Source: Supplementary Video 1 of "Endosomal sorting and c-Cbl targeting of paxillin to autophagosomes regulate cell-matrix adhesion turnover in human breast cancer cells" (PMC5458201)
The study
The authors use human breast cancer cell lines to ask how Rab7, a small GTPase of late endosomes, relates to focal adhesions, the sites where a cell grips its substrate, and to cell movement.

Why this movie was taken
It compares single live cells with and without stable Rab7 knockdown. Left panel, labelled shNT: cell expressing non-targeting control shRNA. Right panel, labelled "shRba7" (a misspelling of shRab7): cell expressing shRNA against Rab7. Cells were seeded very sparsely on fibronectin in serum-free medium and stimulated with 20 ng/ml EGF. The images are greyscale, without a described fluorescent marker, from a spinning disk confocal system. The video legend says BT-20 cells, but the related figure legend says MDA-231-M2, so the line is unsure. Images were taken about every 7 min (7.5 min in the figure legend); tracking is described as lasting 2 h. The stated speed-up (about 360-fold) does not fit this interval at 5 frames per second, and many file frames are repeats, so timing is uncertain. No clock or scale bar is visible in the frames supplied.

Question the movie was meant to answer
Does reducing Rab7 affect the movement of single cells, and if so how?

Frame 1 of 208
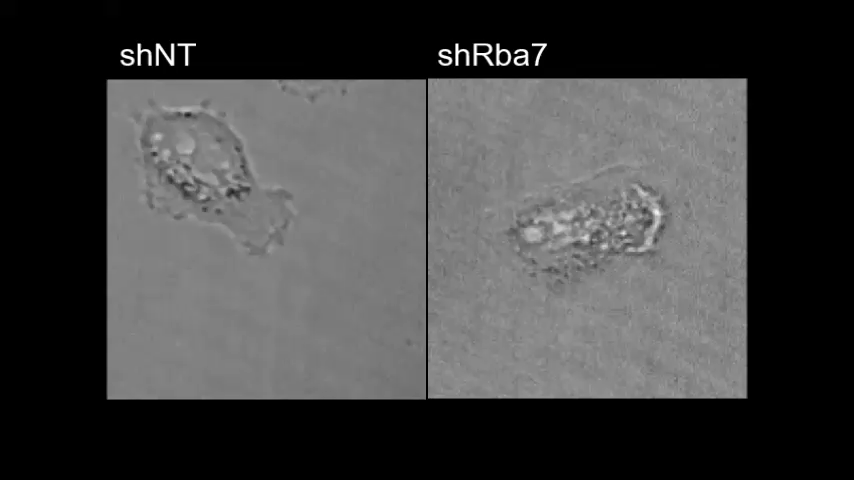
Each panel centres on one breast cancer cell crawling on fibronectin without touching a neighbour, so its movement depends mainly on its own engine. The control is not quite alone: the beaded edge of another cell shows at the margin of its field, less than a nuclear length away, and could bias its direction. In such cells generally, EGF receptor signalling through Rac and Arp2/3 drives actin to push out a thin lamellipodium; integrins grip fibronectin and mature into focal adhesions, and the cell advances only if those grips are also released and the rear contracts. Rab7 directs late endosomes to lysosomes, so it could affect migration through integrin or EGF receptor turnover, or adhesion disassembly. In lung cancer cells, Rab7 depletion changes speed and directness, alters β1-integrin and lowers Rac1 activity (PMC6721790). Knocking it down here asks whether the cell still moves its body, or merely reshapes its edge.

The control cell already looks polarised: it extends a broad, thin lamella, nearly free of organelles and with a ruffled rim, while granules and vesicles crowd beside the probable nucleus, at the lamella's base. Short spikes at the opposite edge may be retraction fibres or filopodia. The Rab7-knockdown cell is elongated and packed with granules, with a faint thin sheet along one flank and a thick curved ridge, probably a ruffle, at one end; its front is less clear. The contrast is unlabelled, so neither adhesions nor late endosomes can be identified, and one frame cannot show movement.

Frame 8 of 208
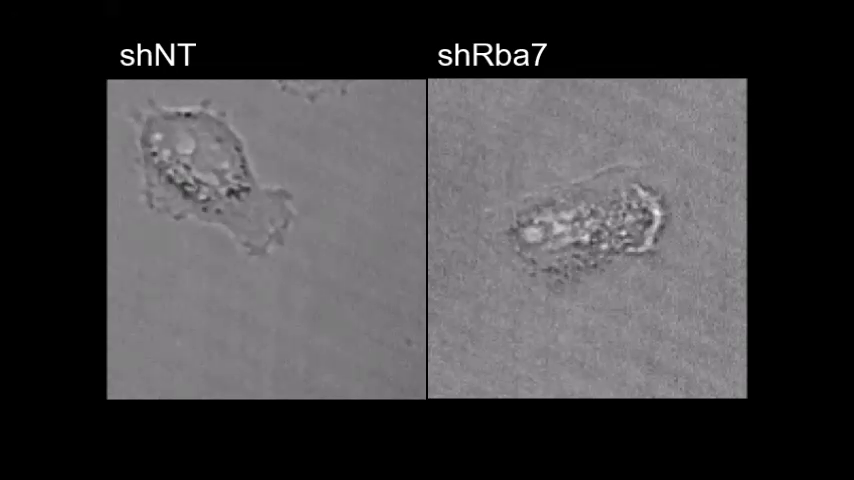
Neither cell has visibly moved or changed shape: the control cell keeps the same lamella, ruffled rim and edge spikes, and the Rab7-knockdown cell keeps its flank sheet and curved end ridge. Even the granules beside the control cell's probable nucleus hold the same arrangement. In living cells, vesicles usually jiggle or travel along microtubules within seconds, and lamellipodia ruffle within a minute or so, so such complete stillness most likely means that one time point is being repeated rather than that both cells have paused.

The interval therefore says nothing yet about Rab7. It cannot show whether the control cell's lamella is advancing or held in place by its adhesions, nor whether the knockdown cell's ridge is an active ruffle. The polarity I assigned to the control cell still rests on shape alone.

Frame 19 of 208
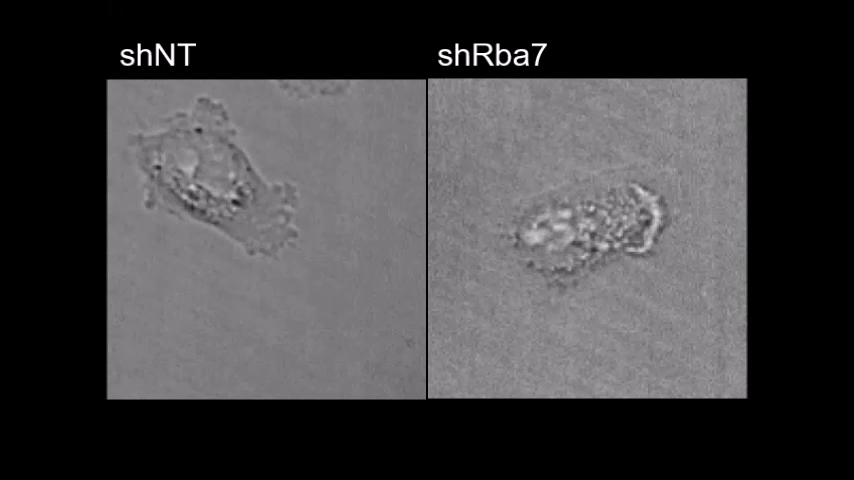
The control cell is remodelling its edge on several sides at once. The end I had taken as the rear, where the spikes stood, has pushed out a new ruffled protrusion, so I should correct my reading of one settled front-to-rear axis. The original lamella persists with a broader, more scalloped rim, while the thin sheet along one flank has drawn in to a smoother, taut edge, leaving small tags outside it. Probably Rac-driven actin assembly is competing between two ends while myosin tension pulls in the poorly gripped flank. The organelles have rearranged, but the cell body has shifted only slightly, so this is mostly reshaping so far.

The Rab7-knockdown cell stays in place and keeps its end ridge. Its flank sheet has become fainter and its internal vesicles have rearranged, so it is alive and active inside. Both cells change in one step after the stillness, supporting repeated images; a single step cannot establish a Rab7 effect.

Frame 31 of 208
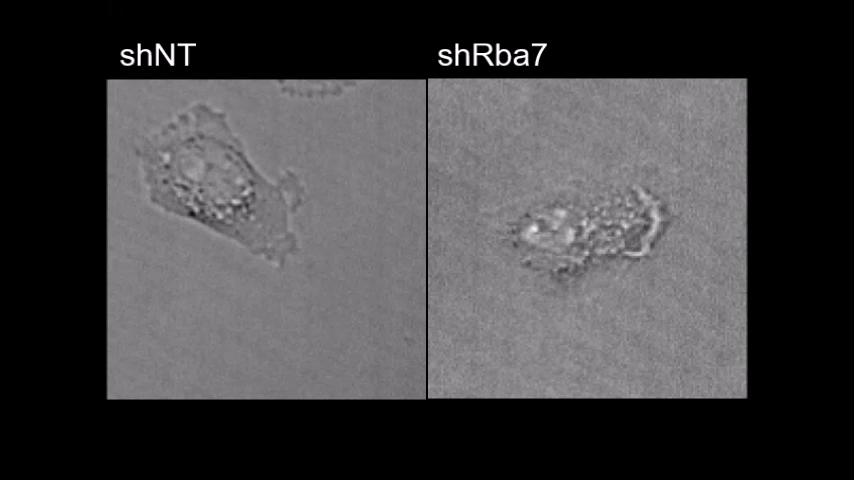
The control cell is redistributing its protrusions again, still without choosing a single front. Its original lamella has split into a small ruffled lobe and a pointed tip that reaches slightly further out, with a smooth, concave edge between them. Such an arc usually forms where actin pushing has stopped and myosin tension bows the membrane between two gripped points, though no adhesions are visible here. At the opposite end, the narrow protrusion has merged into a broader, knobbly sheet, and the nearby flank has spread to about where its tags stood, so that flank's withdrawal was temporary. The probable nucleus has shifted again toward the original lamella, by about a tenth of its length. With the previous step this makes about a quarter of a nuclear length in the same direction, so the body may already be creeping while the edge fluctuates.

The Rab7-knockdown cell again stays put. Its end ridge persists with little change, and the faint flank sheet can no longer be made out, probably retracted or too thin to see. Its vesicles have rearranged, so vesicle movement continues without body movement.

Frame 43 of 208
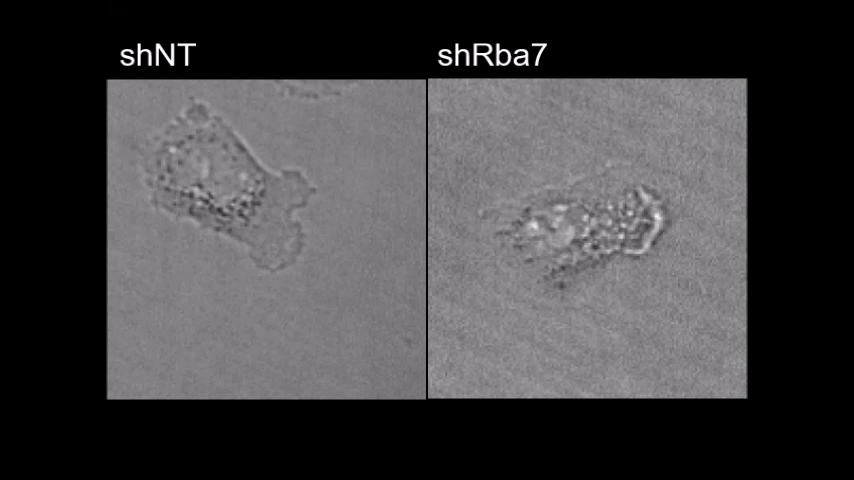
The control cell now favours its original lamella. The small lobe has grown outward and the pointed tip has filled out into a rounded, ruffled fan, leaving a notch between them. Actin assembly has probably restarted at both sites, with the membrane between them lagging or held back. At the opposite end, the broad knobbly sheet has narrowed, leaving a small knob at one corner, and one flank between the two ends stays smooth and taut, as expected under myosin tension. The granules beside the probable nucleus have edged slightly further toward the lamella, so the body may be starting to follow, but the rear has not clearly released.

The Rab7-knockdown cell still holds its position and its end ridge, now more angular. The outline of its thin flank sheet is visible again, so its earlier disappearance was either a brief retraction or a loss of visibility. Fine projections at the end away from the ridge, and a tapered flank extension, show that it can reshape its edge without carrying its body forward. Slow adhesion release could explain this, but no adhesions are visible.

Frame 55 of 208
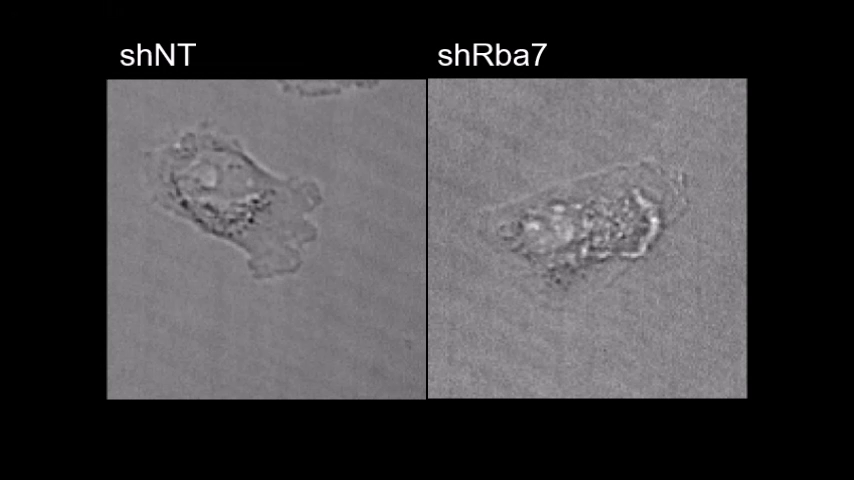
The control cell is carrying its body forward. Its original lamella now has three ruffled lobes that reach slightly further out, the probable nucleus and organelle cluster have moved a little toward them, and the corner knob at the opposite end has drawn in, leaving small tags outside it. Both flanks are now smooth and taut. Probably Rac-driven actin assembly dominates at one end while myosin contraction pulls in the rear as its grips give way. A faint fringe still at the rear suggests release is incomplete.

The Rab7-knockdown cell spreads instead: a thin sheet now borders most of its upper flank and extends beyond the ridge, with a fainter margin below it, while the fine projections at the other end are no longer distinct. The ridge therefore lies inside the true margin; it may be a dorsal ruffle or fold, or simply the steep side where the thick cell body meets the thin sheet. Focus may affect the sheet's visibility, but its outline reaches further. The body stays put, so protrusion is not obviously blocked; coupling it to body movement may be.

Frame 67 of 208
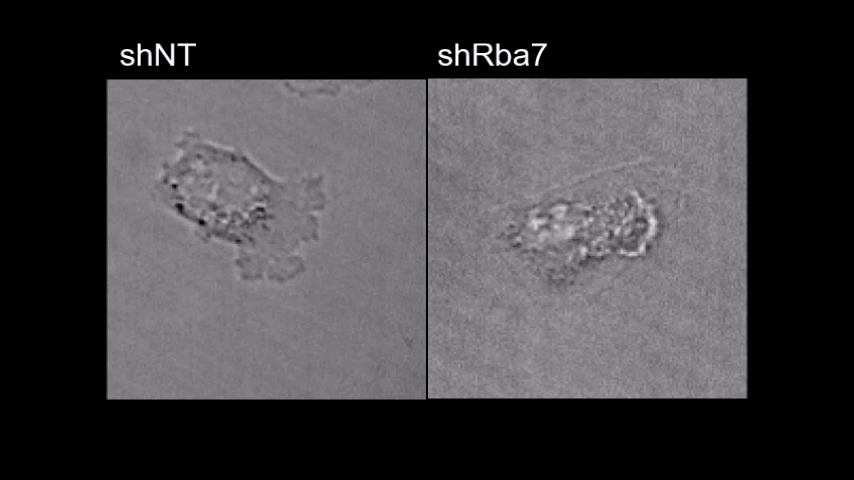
The control cell is shedding more of its rear while its front divides into smaller ruffling units. The faint fringe behind the body has largely drawn in, leaving short tags and spikes close to the rear margin. This fits myosin tension peeling back weakly held membrane, although no adhesions are visible. The lamella reaches only slightly further out: its lower lobe has widened and split into a pair separated by a narrow cleft, and the other lobes have more jagged rims, probably where actin assembly is patchy. The nuclear region has moved a further tenth or so of its length toward the lamella and now lies over half a nuclear length from its start, so the body is travelling in small steps as the rear comes in.

The Rab7-knockdown cell keeps its body in place. Its inner ridge has lost its long lower arm and curves more tightly, so this structure is dynamic, as a dorsal ruffle or fold would be. The thin upper sheet still has a visible outline, but its margin beyond the ridge is fainter, through retraction or focus. Reshaping without travel continues.

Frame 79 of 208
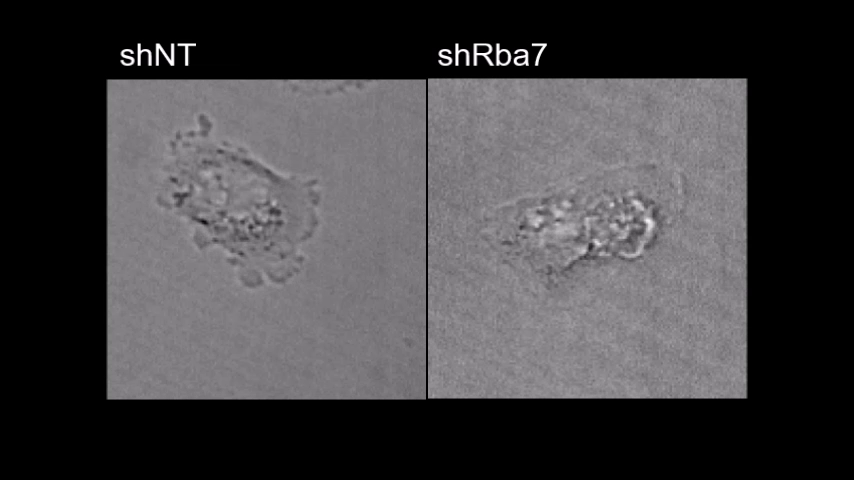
The control cell is protruding on several sides again, so the rear withdrawal I noted last time was temporary. A beaded fringe and a stalk-like knob now extend from the rear corner, and a small triangular sheet has emerged from the previously taut flank, probably as actin assembly locally overcomes myosin tension. At the original lamella, the two lower lobes persist with rounder rims and the notch beside them has partly filled, but the upper lobe has drawn back slightly. The nuclear region and organelles have moved further into the lamella's base, narrowing the clear zone ahead of them. The body is therefore still moving forward, now about two-thirds of a nuclear length from its start, although over this interval the front has gained little and the rear edge has re-extended.

The Rab7-knockdown cell again keeps its body in place. Its curved inner ridge persists, a sharper fold has appeared along the lower flank, and the margin beyond the ridge is visible again, so its earlier fading was not lasting retraction. The thin upper sheet has drawn in slightly. So far only the control's body has travelled.

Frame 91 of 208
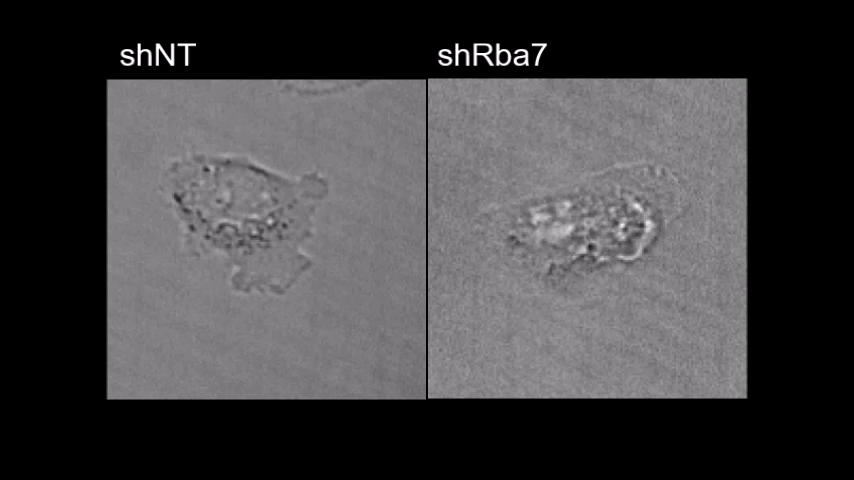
The control cell is turning, concentrating its protrusion in one part of the old lamella. The two lower lobes have merged into a single broad, flat sheet with an angular rim, while the upper lobe has shrunk to a rounded knob on a narrow base and the margin between them has drawn inward. Rac-driven actin assembly is probably now focused at the lower site, with myosin tension pulling in its competitor. The beaded fringe and stalk at the rear have been withdrawn, and the triangular flank sheet is reduced to small tags. The organelles have spread into a band between the probable nucleus and the new sheet, so the interior is reorienting with the front. The body has shifted only slightly that way.

The Rab7-knockdown cell keeps its position and its inner ridge. Its lower-flank fold has changed shape, its vesicles have rearranged, and the thin sheet's margin is more continuous around the ridge end, though still faint. It remodels locally without the control's change of axis.

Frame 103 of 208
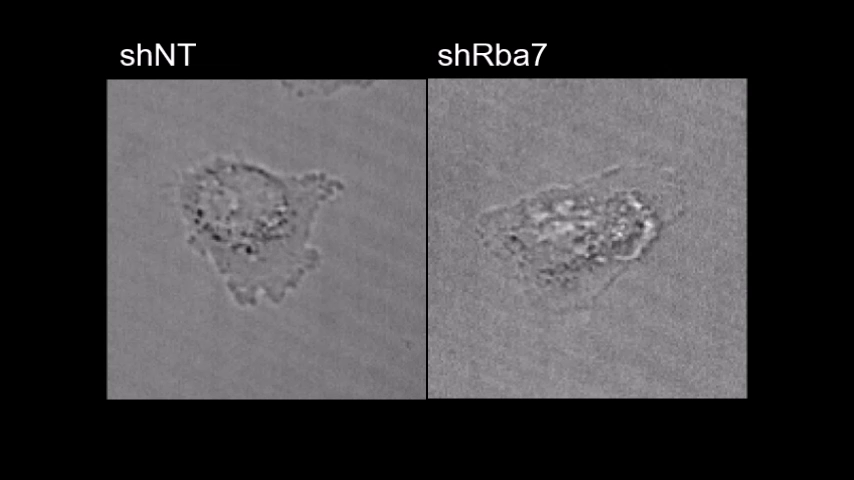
The control cell now advances its front while drawing in part of its rear. Its lower sheet reaches further out and has widened into a wedge continuous with the cell body, with a straight, taut flank and a scalloped rim. The trailing corner behind the probable nucleus has pulled inward, leaving faint fibres outside it. Actin assembly and rear contraction are probably better coordinated here, although earlier withdrawals reversed. The nuclear region is now about four-fifths of its own length from where it started. The upper knob has re-extended as a beaded, ruffled arm, so its shrinkage was temporary and two protrusions still compete. Granules now ring a rounder nuclear region.

The Rab7-knockdown cell spreads around a nearly stationary body. The thin sheet below its lower flank is outlined by a distinct margin, slightly further out than when a margin was last visible there, while granules extend toward the end opposite the persistent ridge. Membrane may have unfolded or newly protruded, with focus affecting how much is visible. Spreading on several sides without clear rear withdrawal would leave traction balanced, one possible reason that it stays put.

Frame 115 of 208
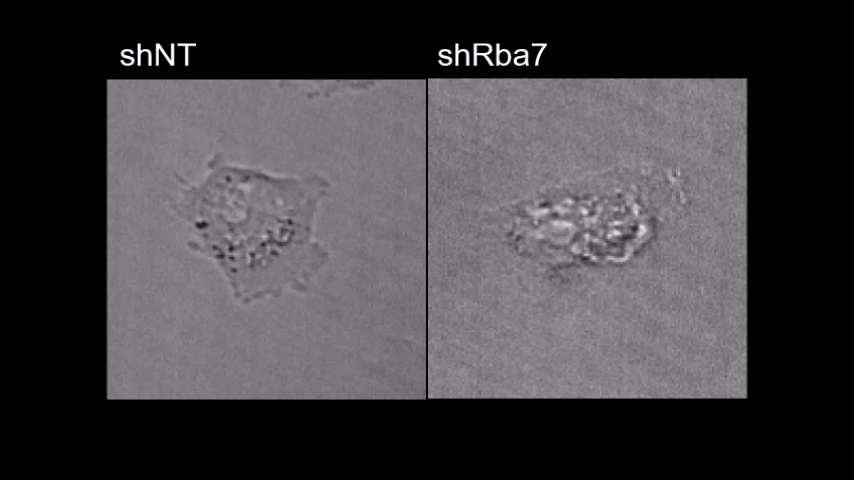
The control cell is flattening and spreading into a polygon, so the coordinated step I described last time has not continued. Its narrow upper arm is shorter and has been absorbed into a broad sheet with a taut edge, while the lower wedge keeps its reach but has a more ragged side lobe. Spikes and small knobs mark the corners at the rear, a shape expected when myosin tension stretches membrane between gripped points. Granules have left their ring around the nuclear region and gathered toward the lower sheet, so the interior still favours that side without clear body travel.

The Rab7-knockdown cell gathers its contents into a more compact mass: granules have drawn in from the end opposite the ridge and from the lower flank, where the thin sheet's outline is lost. Small bright ruffles now mark the margin beyond the persistent ridge. This could be its first rear withdrawal toward that end, but a focus shift could contribute, and the ridge has barely moved.

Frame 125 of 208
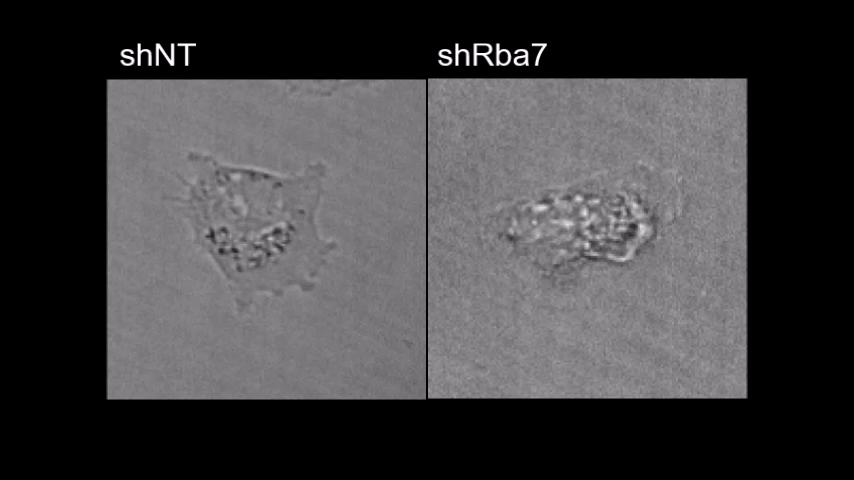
The control cell is pulling against itself from several corners. The corner behind the probable nucleus has pushed out a knobbly extension, and the two corners on the opposite flank and the tip of the lower sheet also reach further, while the margins between them bow inward or run straight. Probably actin assembly is extending the corners while myosin tension draws in the membrane between gripped points. One small flank knob has been withdrawn, but spikes still trail from the rear. The scattered granules have gathered into a crescent between the probable nucleus and the lower sheet, perhaps by microtubule transport, so the interior keeps its bias while the body goes nowhere clear in this interval.

The Rab7-knockdown cell holds its ground. Its granules again reach the end opposite the ridge, so the possible rear withdrawal I raised was temporary or a focus effect; the thin sheet below its lower flank still cannot be made out. The bright ruffles beyond the ridge have subsided into a faint, smoother margin, and the ridge has regained a lower arm. Its edge remains active without producing travel.

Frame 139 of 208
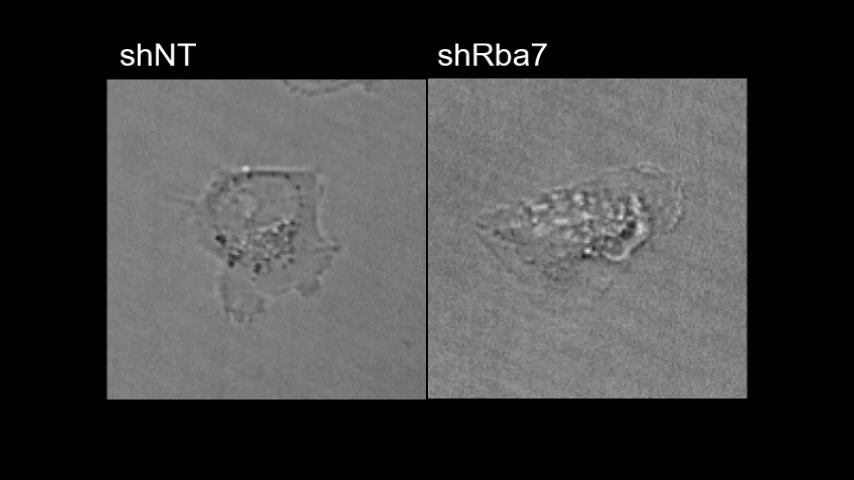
The control cell is pushing out a renewed front while shedding rear corners, so its multi-corner tug-of-war has tilted toward the lower sheet. That sheet's narrow tip has widened into a broad, ruffled lobe reaching further out, separated by an inward-bowed margin from the older side lobe. Behind the probable nucleus, the knobbly corner has drawn in, leaving a trailing fibre, and the neighbouring corner has lost its knob, giving a straighter, taut rear edge. Probably Arp2/3-driven actin assembly is extending the lobe as myosin tension overcomes weaker rear grips. The granule crescent has loosened, with some granules nearer the new lobe, but the nuclear region has moved little.

The Rab7-knockdown cell spreads more fully around its stationary body. Its thin sheet is now outlined along the upper flank and beyond the ridge, and extends faintly below, while the opposite end tapers to a point. Sharper focus may contribute. The inner ridge has curled tighter but stays put, so this cell can still protrude; what it lacks is visible body displacement.

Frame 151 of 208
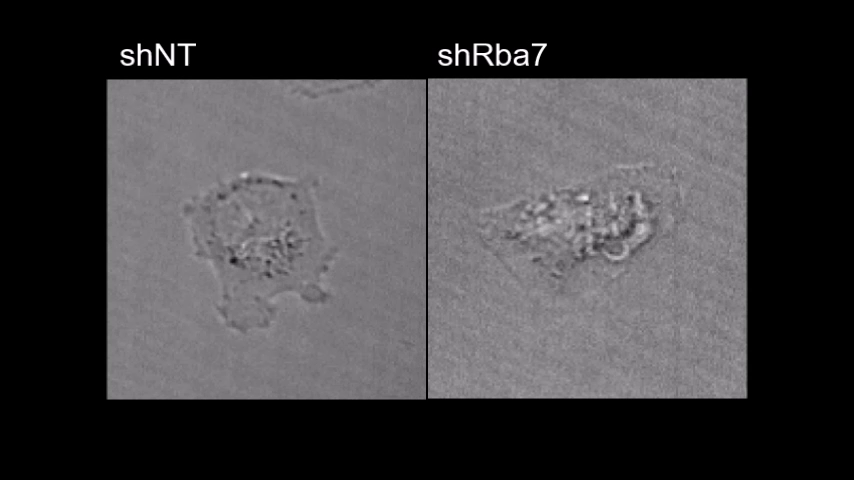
The control cell inches toward its lower lobe without fully freeing its rear. The lobe reaches further out, and the inward-bowed margin has deepened into a smooth arc, isolating the side lobe as a rounded knob. Probably actin assembly drives the lobe while myosin tension bows the membrane between gripped points. At the rear, the straight edge has drawn in slightly and rounded, leaving tags by one corner, but the flank behind the probable nucleus has spread again into a beaded fringe, so part of the shedding I noted was temporary. Granules have regrouped between the probable nucleus and the lobe.

The Rab7-knockdown cell remodels its ridge in place: the tightening lower arm has curled into a nearly closed loop. This could be a dorsal ruffle folding into a macropinocytic cup, which EGF promotes in A431 carcinoma cells (PMC9012786), or a large vacuole beneath the fold; without a marker I cannot tell. The thin sheet's margin beyond the ridge has faded, by retraction or focus, but its upper outline and the taper at the other end remain, and the body has not travelled.

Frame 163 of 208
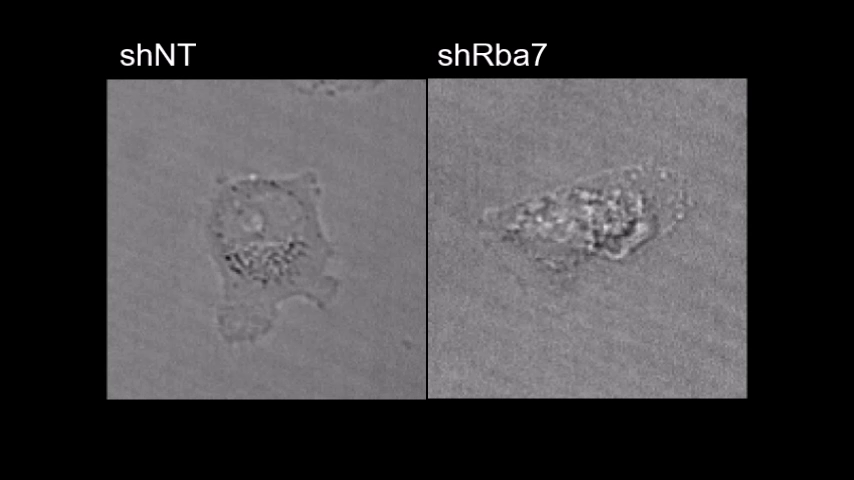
The control cell is narrowing along its axis of protrusion. The flank beside the probable nucleus has pulled in strongly, taking the beaded fringe with it. Myosin tension probably overcame weak grips there, but this releases a side more than the rear: the rear edge stays put, and its two corners bear small knobs. The lower lobe reaches only slightly further out, and the side lobe has reopened from a rounded knob into a broader, angular flap, so actin assembly continues there. The granules have packed into a dense band between the lobe and a clearer nuclear region, where a bright body may be a nucleolus. Their leading edge has barely advanced, so this is compaction rather than transport forward.

The Rab7-knockdown cell has partly opened its near-closed loop, but the lower arm keeps a rounded, U-shaped pocket in the same place. A fold that loosened without closing would look like this, and so would a vacuole or bulge beneath the ridge, so neither is favoured. Its thin sheet stays outlined along the upper flank, and beyond the ridge the margin is visible again and now beaded, probably with small ruffles. The body remains in place.

